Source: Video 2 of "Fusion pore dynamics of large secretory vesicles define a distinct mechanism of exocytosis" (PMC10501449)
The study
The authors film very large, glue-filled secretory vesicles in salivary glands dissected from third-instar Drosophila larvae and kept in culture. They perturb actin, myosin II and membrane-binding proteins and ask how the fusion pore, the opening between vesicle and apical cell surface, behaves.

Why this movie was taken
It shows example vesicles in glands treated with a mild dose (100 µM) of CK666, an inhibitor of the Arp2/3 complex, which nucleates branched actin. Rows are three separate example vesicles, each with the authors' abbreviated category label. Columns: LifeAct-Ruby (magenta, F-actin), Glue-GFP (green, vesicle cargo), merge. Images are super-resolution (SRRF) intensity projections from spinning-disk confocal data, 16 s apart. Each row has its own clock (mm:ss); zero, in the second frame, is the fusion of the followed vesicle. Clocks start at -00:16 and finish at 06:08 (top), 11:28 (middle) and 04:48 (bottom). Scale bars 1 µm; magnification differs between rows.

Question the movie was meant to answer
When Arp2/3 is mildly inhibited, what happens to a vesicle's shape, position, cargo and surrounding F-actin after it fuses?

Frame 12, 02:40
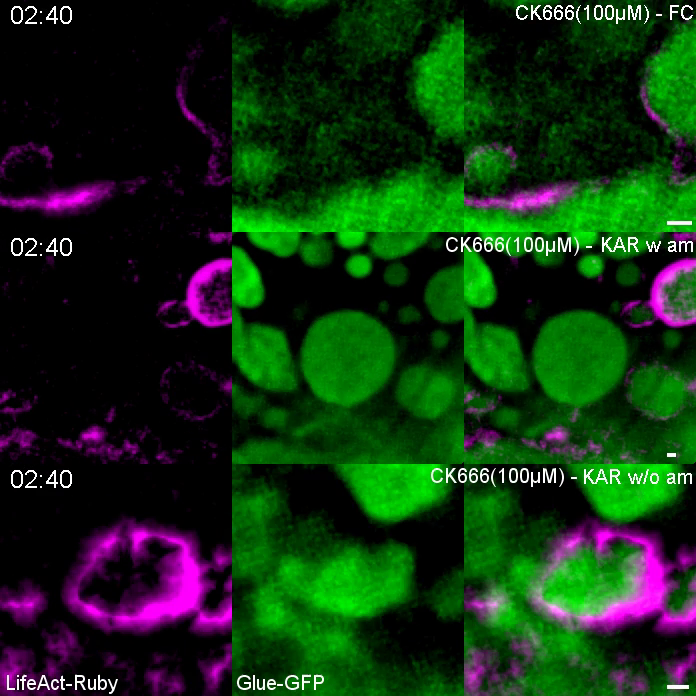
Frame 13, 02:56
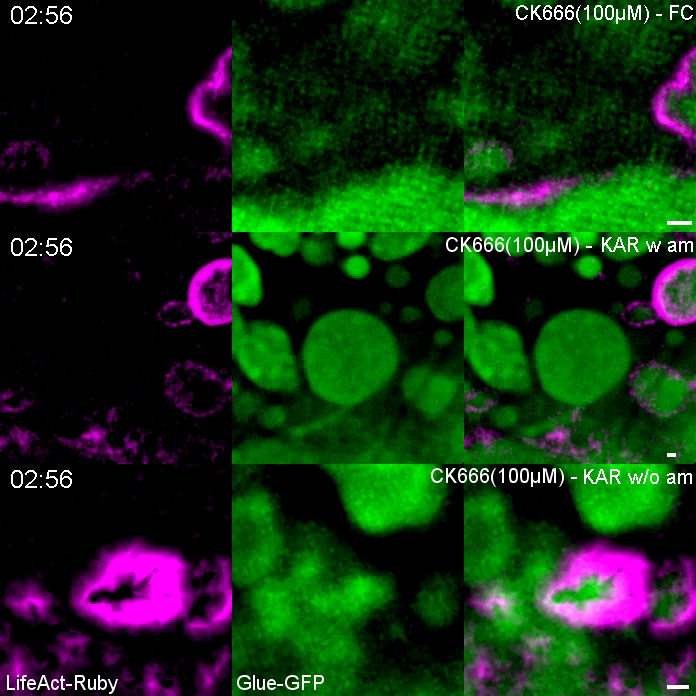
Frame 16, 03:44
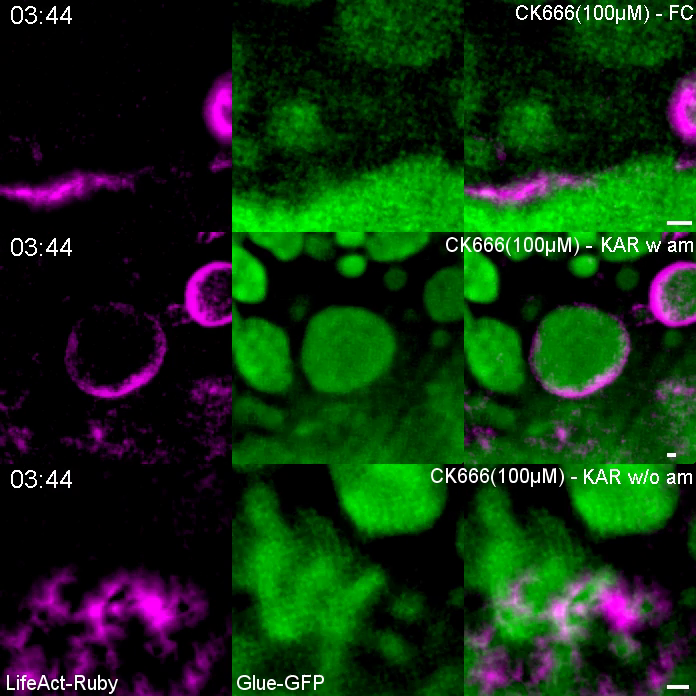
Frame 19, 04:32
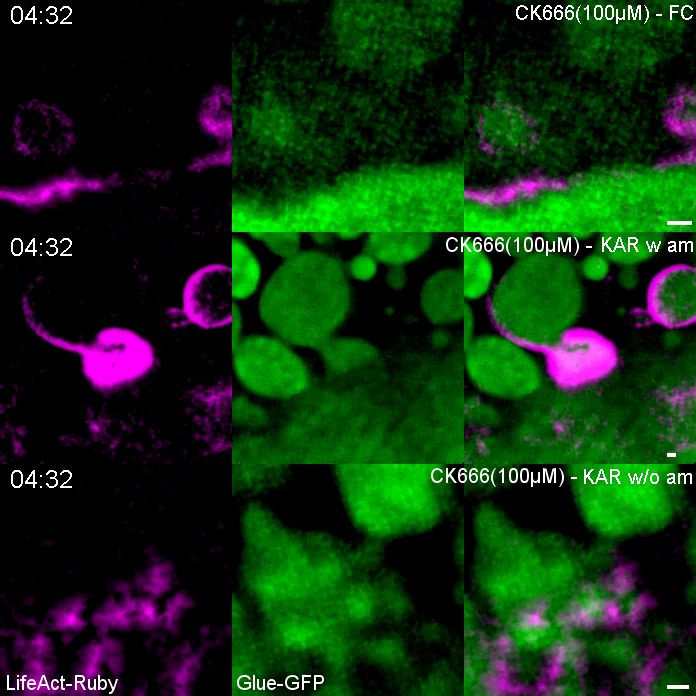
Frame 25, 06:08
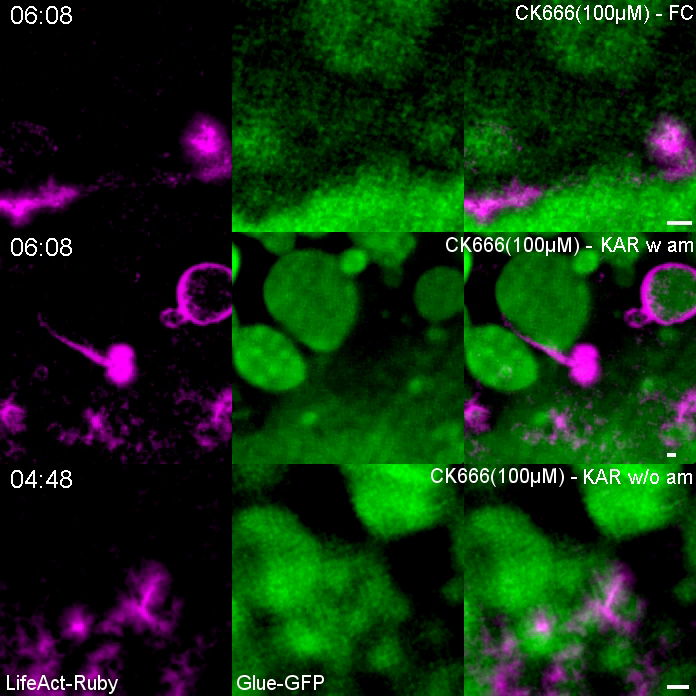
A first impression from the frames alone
The actomyosin coat may slip off the vesicle instead of enclosing collapsed membrane. Seen: from 04:00 a bare bulge grows on the cell-interior side. At 04:16 the coated half and the bare sphere are connected, and by 04:48 a cargo-free actin knot lies beside a bare body about as wide as the vesicle was before contraction. Inference: if the coated membrane had all collapsed inside the knot, the bare body would need almost a whole vesicle's worth of extra membrane within about a minute. The vesicle membrane may instead have slid out through the open end of a contracting actin cap, so the knot could hold little membrane and might not mark a closed pore. That would be a weak coat-to-membrane attachment failure, different from ballooning through a hole and from scission. Membrane added by fusion with another vesicle is the main alternative.

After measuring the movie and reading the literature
Vesicle escapes backward from its contracting actin coat
In one closely measured glue vesicle, contraction of the actin coat pushed the contents inward through the thinnest part of the coat into a bare sphere about as large as the original; whether the vesicle's own membrane slid out of the coat is untested because membrane was not labelled.

What could not be tested comes first. Membrane is unlabelled, the view is two-dimensional and no linker was perturbed, so this movie cannot show that membrane slid out of the coat.

What is seen is clear. A fused glue vesicle normally gathers an actomyosin coat that squeezes its contents into the gland lumen; here, in one measured event, they go the other way. From 04:00 a bare bulge grows on the cell-interior side; at 04:16 a cargo-filled neck joins it to the coated half; by 04:48 an almost cargo-free actin knot lies beside a bare body about as large in section as the vesicle before contraction (about 7,300-8,300 against 7,250-7,740 px²).

The coat is built from the lumen side. Just before escape its thinnest sector (220-240°, signal 25 and 5 against 200-219 opposite) coincides with the bulge axis, about 219°. The first reader's contrast with ballooning through a hole therefore fails: there is a gap, and slipping would be how the balloon is fed.

At roughly constant volume, the bare sphere needs about one vesicle's worth of membrane in about a minute, some five times what early swelling gained. Outflow from under the coat, as in a cell bleb, is the simplest source. But modelled cargo is steady only over three frames (46, 43, 44); it was 58 earlier and is about 54 later, and total area ends 20-30% above frame 16.

That leaves room for a second vesicle. A faint spot lies at the exit site beforehand and the first bulge is brighter than its host (162 against about 118). A candidate neighbour is present in 3 of 3 movies with such an event. It may seed the exit; as the main supply it is less likely, since the first bulge has only about 14% of the final area.

Backward transfer occurs in 5 of 5 events seen: this one, two WT movies, and Arp3KD and CIP4KD stills. So it is not peculiar to CK666. Exit at the thin side holds in 4 of 5, three by eye; V3 goes against it. A bare body of about original size holds in 3 of 5. These are author-chosen examples.

The source paper shows this event in Fig. 2A and draws it in Fig. 2B as deformation and displacement; a reviewer suggested two vesicles. The coat-gap match and rough budget are what is left as new. The legend's refusion at 11:28 is not visible in the bare body.

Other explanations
1. Fusion with a second vesicle. As seed or minor contributor (about 50%, compatible with the best explanation); as the main source of membrane (about 20%). FOR: a faint spot is at the exact site in frames 10-16 (peak 22 rising to about 60); at 04:00 the bulge peaks at 162 against about 118 in the host with a dip to 96 between; modelled cargo rises about a fifth after frame 18; in V6 a small neighbour (about 2,000 px²) vanishes as the host reaches it, and host plus neighbour (about 7,400) matches the later body (7,076 at its largest); in V3 a bright neighbour enlarges; a reviewer read the source figure as two interacting vesicles. AGAINST as main source: the first bulge has only about 14% of the final area, and total cargo does not rise over frames 16-18, when the bulge gains most of a half-vesicle.
2. Coated membrane stays crumpled in the knot and new membrane enters through the pore (about 20%). FOR: fused vesicles swell. AGAINST: needed rate about five times that seen. Not excluded.
3. Scission. The neck is cargo-free by 04:48, but closed and merely narrow cannot be told apart.
4. Focus or projection artefact, an unrelated vesicle drifting in (about 5%). AGAINST: continuous neck, reciprocal change, similar events elsewhere.

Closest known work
Nearest: PMC10501449 (source; opened). Same event, shown and drawn as deformation and displacement. Left as new: the match between coat minimum and exit site (1 measured event) and the rough membrane and cargo budget (1 event).
PMC4852769 (myosin 1c and 1b as possible coat-membrane linkers in surfactant exocytosis; opened at passages): linker perturbation alters compression; no bare-body escape in the passages read.
PMC7348895 (review; opened at passages): myosin 1c proposed to attach coats to membrane, including Xenopus cortical granules; no bleb-like escape in the passages read.
PMC10038153 (Swip-1, same gland; opened by word search): no match for bulge, bleb, detach, slip, balloon.
Not opened, search abstracts only: PMC4632591 (cell blebs), PMC4686765, PMC4359923.

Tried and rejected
A full-sized second vesicle as sole supply: disfavoured by the frame 16-18 cargo balance, not excluded. Strict cargo conservation: not upheld (58 to 43, then up to about 54). Reading pore closure from the knot: not possible. LifeAct amount: saturated. Strand retraction as proof of sliding: the flank strand shortens from about 83 to 31 px over frames 19-31, unevenly, and disassembly or a tether explains it equally. 11:28 as refusion of the bare body: no swelling seen. Technical: a check failed on an import; a check stopped after frame 20, later frames measured in a check. V4 decoded but not viewed.

